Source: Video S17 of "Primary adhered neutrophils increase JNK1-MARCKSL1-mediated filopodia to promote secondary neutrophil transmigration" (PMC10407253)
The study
The authors examine how human neutrophils interact with and cross inflamed endothelial monolayers in culture, and what endothelial kinase signalling (ERK, p38, JNK, Akt) does in this.

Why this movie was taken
It belongs to the flow experiments with altered JNK levels. Human umbilical vein endothelial cells (HUVECs) overexpressing JNK1 were grown to a monolayer and treated with TNFα to mimic inflammation; leukocytes (neutrophils in these assays) were perfused over them at, per the methods, 0.8 dyne/cm². Single greyscale transmitted-light panel with no fluorescent marker shown; the JNK1 construct is GFP-tagged but GFP is not displayed. The clock, apparently in seconds, runs from 0.00 to 878.59, about 8.5 s per frame. Scale bar 25 µm.

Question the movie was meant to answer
How do leukocytes behave on, and relative to, a TNFα-treated endothelial monolayer that overexpresses JNK1?

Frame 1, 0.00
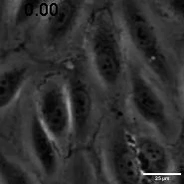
The endothelial cells (HUVECs) form a confluent sheet that stands in for the wall of an inflamed small vein. In other work, TNFα acts through NF-κB and MAP kinases, including JNK, to make such cells display E-selectin, ICAM-1, VCAM-1 and chemokines. Passing neutrophils are slowed by selectins, then chemokine signals activate their β2 integrins, so they arrest, spread, crawl and cross, mostly at cell junctions. Crossing requires the endothelium to loosen VE-cadherin contacts and remodel its actin locally, then reseal. Here the endothelial cells carry extra JNK1, so the experiment asks whether more of this kinase changes how leukocytes attach, crawl or cross under flow.

At the start the monolayer is spread and largely closed: the cells lie flat and elongated, with nuclei and dense nucleoli visible, and they meet along thin, irregular borders. The elongation fits TNFα treatment, though untreated HUVECs can also look spindle-shaped. Highly refractile ridges between some neighbours are probably thicker or overlapping cell margins, and the ragged border between two cells near the scale bar may be a looser contact. I see no definite leukocyte, either rounded on top or flattened beneath, so this frame serves as the endothelial baseline before any clear encounter.

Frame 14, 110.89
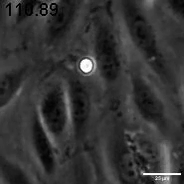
The first leukocyte, presumably a neutrophil, has been caught by the inflamed endothelium. It was absent at 93.83 and now sits on thin endothelial cytoplasm near a meeting of several cells. It is round, highly refractile and about 9-10 µm across, so it has not yet spread or polarised. Its crisp outline means it moved little during the exposure, whereas the blurred streak near the scale bar is probably another leukocyte carried past in the flow. Selectin bonds probably slowed the captured cell, but one frame cannot separate slow rolling from integrin-mediated arrest.

Before it landed, the endothelial cells kept their positions while their edges stayed active. Fine dark border lines faded, broke up or shifted within tens of seconds, for example between the lower central cells, probably as actin-driven margins ruffled and overlapped, though slight focus drift may contribute. The ragged contact near the scale bar persisted. This remodelling began without a visible leukocyte, so neutrophil contact need not have triggered it.

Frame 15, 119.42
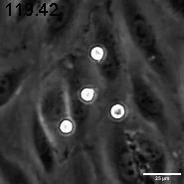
The inflamed endothelium is now recruiting leukocytes in quick succession: four round, refractile cells sit on a surface that held one 8.5 s earlier. The first cell's landing site is empty, so it had not arrested firmly. It may be the central cell, about 19 µm away along the axis of the earlier flow streak, which would mean roughly 2 µm/s, a plausible selectin-rolling speed. It could instead be the upper cell, about 11 µm away, or have been swept off, because one interval cannot track identity.

All four are still about 9 µm across and unspread. The central and upper cells each have a small corner at the edge, perhaps an early protrusion or an adhesive tether, suggesting the first shape change. They rest on cell bodies and near margins, including one at the end of a refractile ridge, but none at the ragged contact, so capture is not confined to that loose-looking border. The endothelial cells hold their layout, and no gap opens beneath the leukocytes.

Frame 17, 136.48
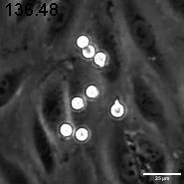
Most of the captured leukocytes have now gone from passing contact to near-arrest. Eight sit on the endothelium, and the four present earlier can all be matched to cells that moved only about 1-4 µm in 17 s, far slower than the 2 µm/s proposed for rolling. Known biology suggests chemokine-activated β2 integrins gripping ICAM-1. Capture is still selective: a cell that landed between the upper and central groups is gone from its site one interval later, swept off or rolled on.

The arrested cells are beginning to polarise. The upper cell's corner has grown into a blunt tip and the cell edges that way, while the rightmost cell has quickly extended a pointed process about 3 µm long without moving off. These tips point in nearly opposite directions, so flow-stretched tethers cannot easily explain both; at least one is probably an actin-driven protrusion.

Three upper cells touch in a chain, perhaps through L-selectin–PSGL-1 capture by neighbours, or a locally adhesive patch. All remain refractile, so none has flattened or crossed.

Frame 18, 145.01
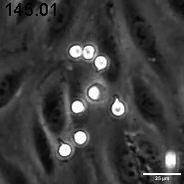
The central leukocyte has begun to spread, the first visible change from a round cell to a flattened one. A thin, phase-dark sheet now extends about 4-5 µm from the side where it had a small corner, while its refractile body has narrowed. This is probably an actin-driven lamellipod gripping through integrins. The sheet could in principle lie beneath the endothelium, but no gap is visible, so I cannot call it crossing.

Firm holding is uneven, so "near-arrest" was premature for some cells. The lower-left cell, if correctly matched, slid about 13 µm (1.5 µm/s) along the flow axis, with a thin dark process pointing back, perhaps a tether. The upper-left cell swung about 8 µm around its neighbour without losing contact, which supports leukocyte-to-leukocyte adhesion.

The rightmost cell's process now ends in a dark tip, and its body has edged about 1 µm toward it, opposite to most neighbours' drift. This favours active protrusion over passive stretching. Another leukocyte streaks past uncaptured.

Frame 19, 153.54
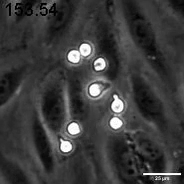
The central leukocyte is turning its spreading sheet into a polarised front. The broad phase-dark rim has narrowed to a tapered process reaching about 6 µm beyond the refractile body, which has shifted about 2 µm. Probably Rac-driven actin growth is concentrating on one side, though the process could also be starting to probe beneath the endothelium. No gap is visible and most of the body remains above, so crossing is not shown.

The rightmost cell has moved another 2 µm toward its process, now a thick, refractile knob. The lower-left cell moved similarly toward its own process, reversing its earlier slide; this weakens a purely passive tether and suggests active pulling, or recoil if flow varied.

Attachment is still turning over: eight cells remain, but one has landed beside the rightmost cell and at least one earlier cell has probably left. The middle-left cell may have slid about 15 µm (1.7 µm/s). The upper chain has split, leaving only one pair touching, so leukocyte-leukocyte contact is reversible.

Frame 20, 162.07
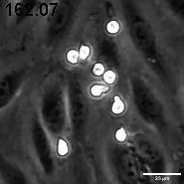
Several leukocytes are being pulled out of round by the balance between grip and shear. The lower right cell, if correctly matched, slid about 8 µm downstream (1 µm/s) and now tapers to a point facing upstream. The lower left cell and one of the upper pair have also become pear-shaped, tips broadly upstream. This shared orientation revives the idea of shear-loaded rear attachments. The rightmost cell, however, has barely moved while its knob shortened and broadened into the body, so active contraction probably contributes too.

In the central cell, the phase-dark process has become refractile as the body shifted another 1-2 µm toward it, probably because cytoplasm filled the protrusion. That thickening makes the earlier suggestion of probing beneath the endothelium less likely.

Turnover continues: two round cells appear, one beside the central cluster, and the middle-left cell has gone, leaving no visible endothelial gap. The sliding cell is now the first held beside the ragged contact, but remains above the monolayer.

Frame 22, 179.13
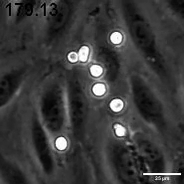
The arrested leukocytes are now drawing in their protrusions rather than going straight on to spread. The central cell's process shortens to a stub and then disappears, leaving a nearly round body about 1 µm toward where it had pointed. The rightmost cell also reabsorbs its knob and rounds up almost in place. Actomyosin contraction probably retracts these extensions while integrins keep the cells anchored, so the central cell's "polarised front" was transient.

The lower left and lower right cells creep about 2-3 µm upstream, toward their earlier tips, over both intervals. Shortening of an upstream attachment fits, by active pulling or elastic recoil if shear eased.

The upper pair diverges: the right partner elongates to about 11 µm, while the left narrows and darkens centrally. As its neighbours stay bright, this may be early flattening, but crossing is not evident. Two weakly held cells left within 8.5 s, and a new round one arrived near the top. The endothelium shows no gap.

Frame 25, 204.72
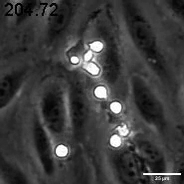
The arrested leukocytes are now entering a real spreading phase, so the retraction in my last note was only a pause. The left member of the upper pair first kept its dark centre, then put out a phase-dark sheet that grew within two intervals to about 11-14 µm, while its refractile body shrank from about 7 to 5 µm. That exchange fits a neutrophil sliding cytoplasm beneath the endothelium, making this the best crossing candidate so far, but Rac-driven flattening on top would look similar. The cell just downstream also extends a broad front toward this site, so the patch may be unusually adhesive. Dark patches now flank the shrinking rightmost cell, perhaps its own thin spreading margin.

Another leukocyte probably rolled: successive positions from the uppermost site to beside the now ruffled cell at the ragged contact imply about 4, 3, then 0.8 µm/s, if they are one cell. The lower-left cell creeps steadily downstream at about 0.2 µm/s, reversing its earlier upstream movement.

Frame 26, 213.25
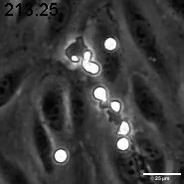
The leftmost upper leukocyte has moved most of its visible bulk into its flat, phase-dark part. Its refractile remnant shrinks from about 5 to 4 µm, while the sheet reaches roughly 12-14 µm, gains a sharper outline and pushes out a blunt lobe. This steady transfer strengthens it as the crossing candidate, with the bright remnant probably the portion still above the endothelium. Tight spreading on top remains possible, as no pore or overlying margin is visible.

The central leukocyte's corner has lengthened into a process that overlaps the nearer dark patch. Contact alone does not give it that patch, because both patches first appeared along the rightmost cell's edge and the rightmost body shrinks again, from about 7 to 6 µm, as they grow. The rightmost cell is therefore flattening or starting to cross.

The ruffled cell has contracted into a compact pear, while its round neighbour slides about 5 µm. The pointed uppermost cell is gone from its site. A round cell now sits about 9 µm away almost straight across the flow axis, so it is more likely a newcomer than the same cell carried on.

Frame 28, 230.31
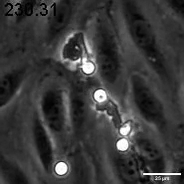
Two leukocytes have probably finished crossing the endothelium. The leftmost upper cell's refractile remnant shrinks to a fleck and then leaves only a thin bright arc, while its phase-dark body reaches about 18 µm long with a scalloped front. The rightmost cell finishes over the same 17 s, from a 6 µm refractile body to none, becoming a lobed dark strip. Both had begun to gain dark margins by 196, so each conversion takes roughly 35 s. In other flow assays, adherent neutrophils look bright and transmigrated ones dark grey (PMC7911467). No pore is visible, so complete flattening on top remains possible.

The upper right partner's slender refractile part nearly vanishes as a dark edge lengthens toward the first crosser, suggesting it is following at the same permissive spot.

The central cell rounds up again while the patch it had overlapped merges into the dark strip, which supports the rightmost cell as that patch's owner. The ruffled cell reopens a dark-edged flap. Elsewhere adhesion fails: the uppermost cell leaves, and the lower-left cell slips downstream at about 0.5 µm/s.

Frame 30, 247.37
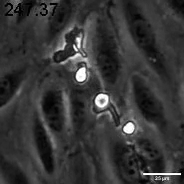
The first probable crosser has started crawling: its phase-dark front extends as a narrowed lobe about 6 µm away from its partner (roughly 0.4 µm/s), keeping its dark contrast while loose cells nearby wash off. Actin-driven crawling beneath the endothelium fits this best, though a tightly flattened cell on top is not excluded. The partner regains a slender refractile rod, so I was premature in saying its bright part was nearly gone; it may still be partly above, although a halo trapped between two dark cells could contribute.

The dark strip below narrows and smooths while its far end stays almost fixed, as a trailing rear might. It now forms a hem under the central cell, whose dark centre enlarges, so ownership is open again; this cell may itself be flattening.

Just downstream of the first crosser, a round leukocyte slides about 6 µm, then becomes a pear with a dark flap. The ruffled cell's flap widens, then retracts into a compact round body. Its neighbour and the lower-left cell depart, and no endothelial gap is visible.

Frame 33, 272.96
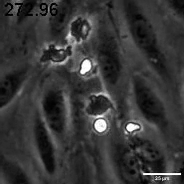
The partner of the first crosser has now probably crossed too. Its refractile rod shrinks to a spot and disappears, leaving a scalloped, phase-dark body about 12 µm across with a pale interior patch. The pair then separates: the partner crawls away while the first crosser advances about 9 µm the other way and draws in a hooked rear. Such divergence argues for self-directed, actin-driven crawling, probably beneath the endothelium, rather than drag by flow.

The lower dark strip shows the same cycle. Its tail retracts about 10 µm in 25 s as lobes spread at the opposite end, giving a compact dark body. In the last interval the round central cell leaves its top and probably reappears about 16 µm away (1.9 µm/s), uniformly bright. The hem was therefore probably the rightmost cell's, and the central cell's dark centre an optical effect of overlap, not flattening. Rapid conversion of the central cell plus a newcomer remains possible.

The cell near the upper pair creeps about 6 µm toward their site. No endothelial gap is visible.

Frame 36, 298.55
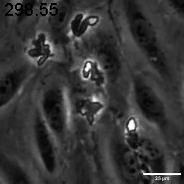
The endothelium is now probably admitting another leukocyte, at the permissive patch where the first pair went through. The cell that crept there starts almost wholly refractile; its bright part shrinks at each interval, to about 5 µm long, as the dark flap grows into a lobed body still joined to the remnant. This repeats the transfer seen in the first crosser. The refractile endothelial ridge beside it fades, perhaps as overlapping margins thin or shift, but no pore is visible.

At the ragged contact, the persistent cell gains a dark region about 8 µm long. It may be inserting there, but its bright body shrinks and then elongates again, so entry is unproven.

The earlier probable crossers crawl by branching: the first advances about 10 µm (0.4 µm/s), its partner splits into a V, and the lower one becomes three-armed. Competing actin-driven fronts would explain this. The round cell beside the lower crosser left within 8.5 s, supporting loose attachment.

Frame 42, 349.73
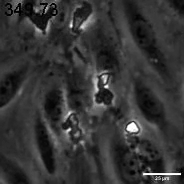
The leukocyte entering at the permissive patch has probably finished crossing. Its refractile remnant is almost gone within 17 s, and its lobed, phase-dark body then moves about 13 µm away. A pale, dark-edged loop later reopens at its rear. The V-shaped partner had a similar loop that filled in without the cell rounding up, so a pale interior alone is weak evidence that part of a cell is still above.

The first crosser resolves its competing lobes into one compact body with a pointed rear and travels about 20 µm (0.4 µm/s); the partner also merges its arms into a broad front and narrow tail. The lower crosser goes the opposite way, about 16 µm, which again favours self-driven crawling, probably beneath the endothelium. The refractile endothelial ridge brightens as this cell draws alongside, peaking near 324, then dims as the cell passes. It may be bowed up or squeezed for a time, although the leukocyte's own halo would add to the brightness.

At the patch, a dark line about 12 µm long appears and persists, either a remodelling endothelial border or a narrow gap.

The cell at the ragged contact ruffles, then contracts into a bright, compact body, so the insertion I suggested there probably failed.

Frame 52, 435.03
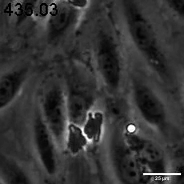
The probable crossers keep migrating after entry, and two now meet. The cell with the rear loop draws the loop in within 17 s, crawls about 23 µm (0.3 µm/s) and stops against a neighbour that shifts only about 6 µm. Its front arrives first; a wider rear lags behind a narrow waist, then closes up into two prongs, probably by actomyosin contraction. The cells stay distinct; attraction between them or a shared path is possible. The neighbour turns from pale to uniformly dark without rounding, probably as its cytoplasm thickens.

Of the two farther cells, the first crosser leaves view and its partner keeps only an edge in the field. They had flanked an endothelial nucleus, and no opening marks the ground they left. At the patch, the dark line shortens to a spot, then fades into a faint ragged border, so it was transient, fitting resealing or margin remodelling.

The cell at the ragged contact stays anchored, its refractile part shrinking from about 9 to 6 µm. That could be rounding or renewed insertion. I see no new leukocyte captured.

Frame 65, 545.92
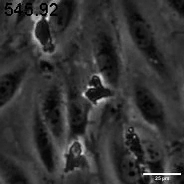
The leukocyte held at the ragged contact has probably crossed at last. Its refractile part shrinks from about 6 to 4 µm within 34 s, then by 495 to a small ringed spot that lingers, while a lobed, phase-dark body lengthens along the endothelial border. The insertion I called failed was therefore probably only a stalled attempt. The lingering spot may be a tail still above the endothelium, so completion is uncertain.

The touching pair separates. The right cell stretches away, rounds into a compact dark disc, then travels about 23 µm back toward the patch and splits into three arms; its neighbour moves about 12 µm the opposite way and regains a pale centre. Contact was brief, and each cell probably repolarised its own actin front.

A dark leukocyte from the upper margin bends around an endothelial nucleus, as expected if that thick region obstructs its crawling. Ahead of it, a small dark endothelial patch appears near 486 and persists, perhaps a gap or remodelling margin. The flow still delivers cells: one passes blurred at 452, and a round one sits in crisp focus beside the pair at 477.68 but is gone 8.5 s later, so its hold never became firm.

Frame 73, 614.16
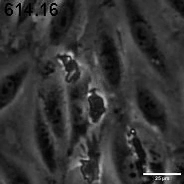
The crossed leukocytes, probably beneath the endothelium, keep migrating by settling contests between competing fronts. The three-armed cell first widens one side arm, then withdraws it as another lobe grows in a new direction. Within about 35 s its cytoplasm pours through a narrow waist into that lobe, leaving a compact dark body with a small tail, about 11 µm on. This fits one actin front winning while actomyosin pulls in the rest.

The leukocyte from the upper margin travels about 28 µm (0.4 µm/s) while thinning into pale, looped lobes with a pointed rear. It passes beside the dark endothelial patch, which persists, so even if that patch is a gap, this cell did not use it. The lower cell moves about 13 µm and pales, probably spreading thinner; fine dark streaks behind it may be wrinkled endothelial margins or retraction fibres.

The cell at the ragged contact smooths into a strip about 20 µm long, but its ringed spot stays within about 2 µm and turns brighter. Its rear is probably still held above the endothelium, so crossing remains unfinished.

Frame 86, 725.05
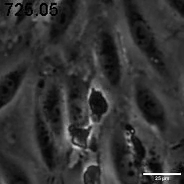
The crossed leukocytes, still probably beneath the endothelium, now migrate in single file. The follower's pale, looped lobes pour through a narrow waist into a compact dark body as it travels about 26 µm in 77 s (0.3 µm/s). It comes within about 3 µm of the three-armed cell's successor, pauses at the site that cell has vacated, then edges on. The leader advances about 22 µm, fastest near the end, and flattens into a paler sheet with competing corners. A shared path between elongated endothelial cells, or chemical attraction, could guide both; I see no clear contact. The bright band between them may be squeezed endothelium or merged halos.

The small dark endothelial patch breaks up, and a compact dark spot appears about 9 µm away, favouring margin remodelling over a fixed gap. Endothelium stays continuous where the follower had been. A round leukocyte rests on the monolayer at 682.40 and is gone one interval later, so contact still occurs without lasting arrest.

At the ragged contact, the leukocyte's ringed spot persists nearly in place while its strip shortens and a dark lobe appears beside the spot. Its rear remains probably tethered, so crossing is still incomplete.

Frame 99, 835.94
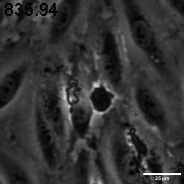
The two leading crossers have broken out of single file: both turn back, so my idea of a shared guiding track now looks weak. The follower closes about 9 µm on the leader until their edges nearly meet. The leader, already extending an arm the other way, curls around an endothelial nuclear region and travels about 28 µm net, mostly in the first 60 s, thinning into pale loops. The follower then grows a lobe on the opposite side, pours itself into it, moves about 10 µm in 34 s and rounds up near its starting site. Close contact may have prompted its new actin front, though spontaneous repolarisation is equally possible.

The endothelial nuclear region looks darker and reaches into space the leader vacated, perhaps because the nucleus was displaced or simply unmasked. The compact dark endothelial spot vanishes by about 780 as the broken-up dark patch re-forms close to its old place, so these marks come and go along one border, as shifting margins would. The third cell leaves view and exposes no open gap.

At the ragged contact, the ringed spot stays in place but dims as the nearby dark lobe shrinks. The rear is probably still held, with crossing unfinished.

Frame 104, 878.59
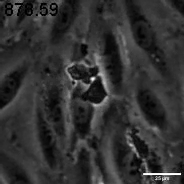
The two crossers, probably still beneath the endothelium, turn toward each other again, so the repolarisation in my last note did not keep them apart. The leader first climbs as pale loops, then sends out a side lobe that fills with dark cytoplasm, moving about 15 µm net (roughly 0.35 µm/s). The nearly round follower raises a bump, sharpens it into a point toward the leader, and finally adds a side arm over the neighbouring endothelial nucleus. Their edges come within 1-2 µm, so attraction is plausible, though chance meeting in confined space is not excluded.

At the permissive patch where three leukocytes had crossed, a small dark endothelial mark roughly doubles in area to about 5 × 8 µm with sharp edges as the leader approaches but before it arrives. It lies some 25 µm from the earlier dark patch, so it is a separate site. It could be a small gap reopening or a margin drawing back.

At the ragged contact, the ringed spot loses its ring only in the final frame, so rear release is possible but unproven. The monolayer otherwise stays closed; without a control, none of this can be credited to JNK1.

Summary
TNFα-treated endothelium captures flowing leukocytes, presumably neutrophils. In other work, selectins slow them, chemokine-activated β2 integrins arrest them, and endothelial junctions open and reseal as they cross. Here the monolayer held no definite leukocyte until 110.89; by 136.48 eight round, refractile cells sat on it. Some slid at 1-2 µm/s or left, while others polarised, then briefly withdrew their protrusions (162-179). From about 196 several transferred their bulk from a refractile body into a phase-dark one, the usual sign of diapedesis (PMC7911467). Two probably finished by 230.31, a third by 272.96 and a fourth by 349.73. A fifth, at the ragged endothelial contact, stalled, then mostly darkened by about 495, but its rear probably stayed held until at least the last frames. Leukocytes that touched down later (477.68, 682.40) were gone within one interval. The crossers crawled on at roughly 0.3-0.4 µm/s, probably beneath the endothelium, by extending competing fronts and withdrawing the losers. The endothelium kept its layout and stayed largely closed, although small dark marks came and went along its margins and one, possibly a gap, grew near the end at the site of the earlier crossings.

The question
The movie answers it partly. On this endothelium leukocytes can be captured, detach or arrest, spread, probably cross and keep migrating. Frames 110.89-162.07 show capture and turnover, 196-349.73 the bright-to-dark conversions, and 349.73-878.59 the later crawling, with 435.03 showing dark cells whose passage left no lasting opening. Crossing itself is inferred: transmitted light shows neither a pore nor which layer a cell occupies, so tight flattening on top is not excluded. The effect of JNK1 is not answered, because this is one field with no matched control, JNK1 expression is not displayed, and the match to this file is uncertain. Two other flow movies of the study, whose exact conditions are not confirmed here, show the same capture followed by bright-to-dark conversion, so the sequence itself does not point to extra JNK1.

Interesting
1. Three leukocytes probably crossed at one small patch between 196 and about 316, and a dark mark grew there near the end. In similar cultures, neutrophils reuse an exit site where one endothelial cell protrudes over the junction (PMC8437435). A local ICAM-1-rich or junction-weakened site, or conditioning by the first crosser, could explain this; landing position could too. Confidence is moderate for clustering, low for cause. Test: map many crossings against labelled VE-cadherin and ICAM-1, compared with randomised positions.

2. The leukocyte at the ragged contact kept a bright spot nearly in place for over 300 s, whereas the first two conversions each took about 35 s. Its rear may be trapped by integrin adhesion, as seen when uropod release is delayed in mice (PMC10431918), or by a tight pore, so a loose-looking border need not mean easy passage. Confidence is moderate. Test: confocal imaging of labelled leukocyte and endothelial membranes, with LFA-1 blockade or myosin inhibition.

3. Crossers repeatedly met, separated and reversed (435-546, 725-879). This could reflect leukocyte signalling such as LTB4, or chance in confined space. Confidence is low. Test: track many pairs with and without LTB4-receptor blockade, against simulated random encounters.

